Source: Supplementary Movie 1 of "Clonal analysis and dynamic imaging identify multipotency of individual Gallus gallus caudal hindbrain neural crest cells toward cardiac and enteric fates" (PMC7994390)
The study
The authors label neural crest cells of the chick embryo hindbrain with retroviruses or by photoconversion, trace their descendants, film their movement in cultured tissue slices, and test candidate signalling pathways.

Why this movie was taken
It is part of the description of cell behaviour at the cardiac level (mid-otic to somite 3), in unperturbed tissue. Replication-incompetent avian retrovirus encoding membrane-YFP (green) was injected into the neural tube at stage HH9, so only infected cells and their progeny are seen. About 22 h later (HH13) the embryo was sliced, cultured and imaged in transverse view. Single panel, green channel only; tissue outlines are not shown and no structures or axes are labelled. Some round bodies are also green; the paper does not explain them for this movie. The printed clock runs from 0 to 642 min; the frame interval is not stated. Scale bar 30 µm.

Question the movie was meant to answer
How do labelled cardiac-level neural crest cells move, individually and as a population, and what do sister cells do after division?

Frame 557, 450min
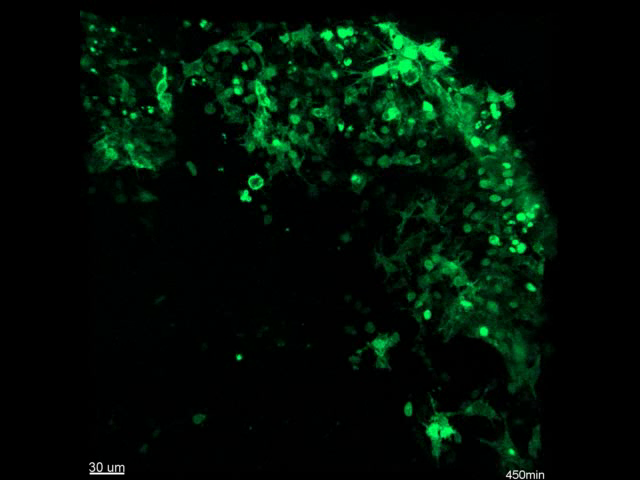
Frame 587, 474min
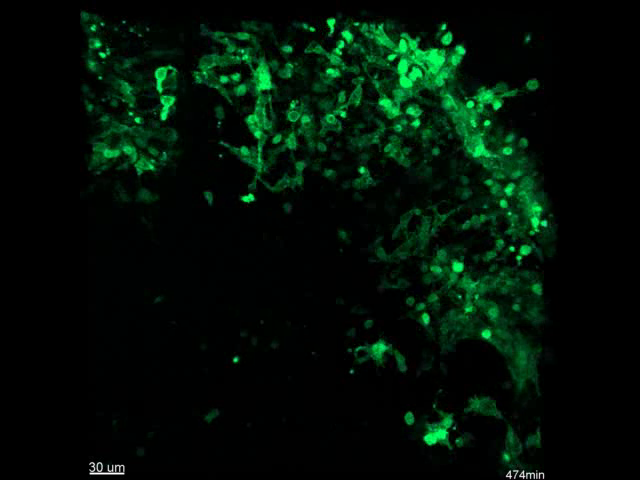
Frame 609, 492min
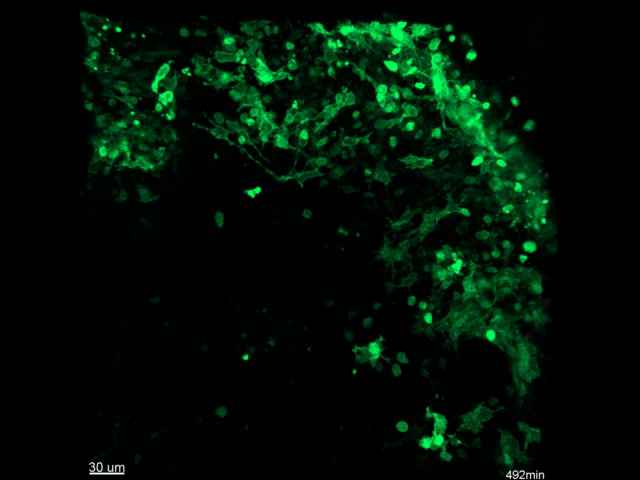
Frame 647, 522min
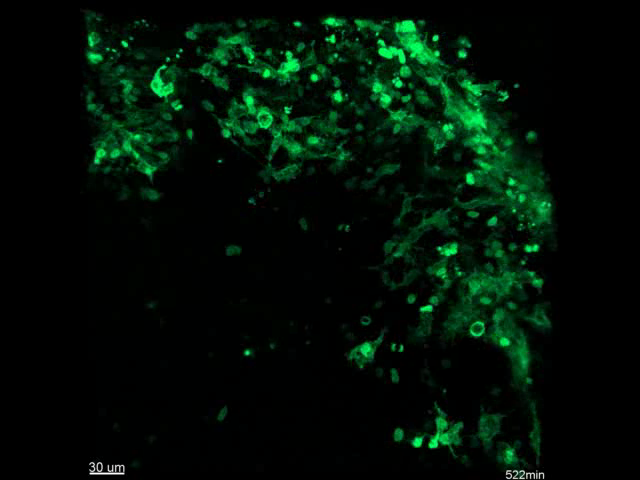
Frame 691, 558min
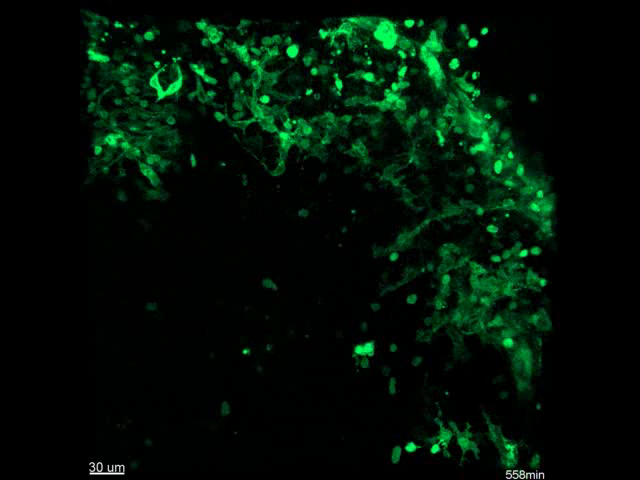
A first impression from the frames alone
A lone, dim oval body travels roughly 150 µm ventrolaterally, well outside the visible crest network. Seen: across the spaced frames, a faint oval body can be linked from beside the neuroepithelium at about 450 min, past the medial group's ventral edge (462-498 min), into open territory (516-558 min), and most of the way toward the stationary ventral cell by 606-630 min. By eye this is about 150 µm in 180 min, or 0.8-0.9 µm/min. That is close to the early medial leader's speed, but kept up longer and in a period when the network makes little net advance. A second oval body and a bright speck farther ventral barely move, so slice drift cannot explain it. Inference: it may be the nucleus of a migrating cell whose membrane is too dim to see, taking a medial-to-ventral route the notes missed. If it is crest, some cells travel alone and the membrane network under-reports migration. A macrophage, blood cell or endothelial cell is also possible.

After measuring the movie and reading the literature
A lone labelled nucleus crosses open embryonic tissue
In one movie of a chick embryo slice, one glowing body out of 29 isolated ones, probably the nucleus of a single labelled cell, moved about 180 µm almost straight from beside the neural tube through tissue with few other labelled cells; whether it is a neural crest cell was not tested.

No marker, z-stack or second colour is available, so what this body is and where it came from remain inferred. What is seen is solid: one small oval crosses the poorly labelled tissue ventral to the medial crest group, as the first reader said. The movie has 108 real time points, 6 min apart, and in all 39 from 414 to 642 min the oval is linked without a gap, with no competing candidate within 16 µm. Between 450 and 630 min it moves 157 µm at 0.88 µm/min with directionality 0.89. Its mean square displacement grows with exponent 1.95, nearly straight travel. Three nearby bodies moved 7 to 18 µm in the same time, so drift does not carry it. It is the only one of 29 isolated bodies to move over 100 µm. It is therefore an outlier, and one event in one slice.

What is it? It is a smooth filled ellipse that rotates and indents like a nucleus. Signal drops to background 10 px from its centre, where a membrane-labelled cell in the same movie is still bright. The source figure offers a plain reason: panel 4a, made from this movie, is labelled H2B-YFP and Mem-YFP, while the caption and text mention membrane-YFP only, and cells were tracked by their nuclei. The cell may simply lack the membrane virus. The reader's inference of a nucleus is supported; dim membrane as the reason probably is not. Two results cut against easy confidence: movie 2, labelled membrane only, also has round isolated bodies, and this body moves faster than the rest, so its speed does not mark it as typical crest.

Where does it come from? It can be followed back to the tube's basal edge at about 348-384 min. But another nucleus passes from open tissue to well inside the tube outline, so bodies overlap in depth and exit through the ventral wall cannot be claimed.

In movie 2, 0 of 12 isolated bodies moved as directly, though 1 of 12 wandered 147 µm. The behaviour is thus not shown to repeat.

The likeliest account is a lone, directed crest cell. The paper already reports individual migration, some of it directed, with displacements up to about 205 µm, so this fits its range. An endothelial cell, which also roams singly near crest in quail, is not excluded. The most useful outcome is the labelling mismatch between figure and caption, which means that the membrane network alone probably misses some labelled cells.

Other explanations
1. Endothelial or other mesodermal cell infected by leaked virus (about 0.13). For: single endothelial cells roam near crest in quail (PMC5159958), and this body is a speed outlier. Against: virus was placed in the neural tube. Untested: endothelial marker.
2. Neural tube cell leaving through the ventral basal edge (about 0.1). For: it lies on that edge at 348-384 min, then separates. Against: another bright nucleus passes from open tissue to deep inside the tube outline between 204 and 354 min, so bodies overlap in depth. Untested: z-stack.
3. Macrophage, blood cell or debris (about 0.05). For: the authors report nuclear-like red autofluorescence in blood or dying cells. Against: smooth ellipse of stable size, directed steps for 228 min.
4. Several bodies crossing focus, or drift (under 0.02). Against: gap-free track, near-still neighbours.

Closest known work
Nearest: PMC7994390 (source, opened): same movie; crest cells moving individually, some directed, displacements up to about 205 µm. Left as new: only the description of this one body, its route beside the ventral tube and its isolation.
PMC4893160 (opened, passages): chick cranial crest at rhombomere 4, MSD slopes about 1.6-1.7, moving as an intermingling group. Same: directed movement. Differs: pre-otic, in a group; this body 1.95 and alone.
PMC5159958 (opened, passages): quail crest and endothelial cells; single endothelial cells filmed in transverse view, isolated crest cells marked. Same: lone nuclei. Differs: pre-otic, cell types marked.
PMC5728719 (abstract only): trailblazer crest cells. Ventral exit of neural tube cells is known to me from memory only; searches found no open paper.

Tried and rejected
Drift, focus-swap and repeated-frame artefacts. Membrane around the oval: none, with a positive control that shows one. Identity with the bright oval of 0-300 min: rejected, since at 354 min that one is near (142,117) px and the target near (172,137) px. A first tracker jumped to other objects and was discarded. Movie 2 as a negative control for round bodies failed. A linker limited to bodies with no near neighbour found 0 of 64 tracks over 100 µm because it cut this oval into pieces of 66 and 51 µm (directionality 0.93 and 0.81); it is stricter, not contradictory.

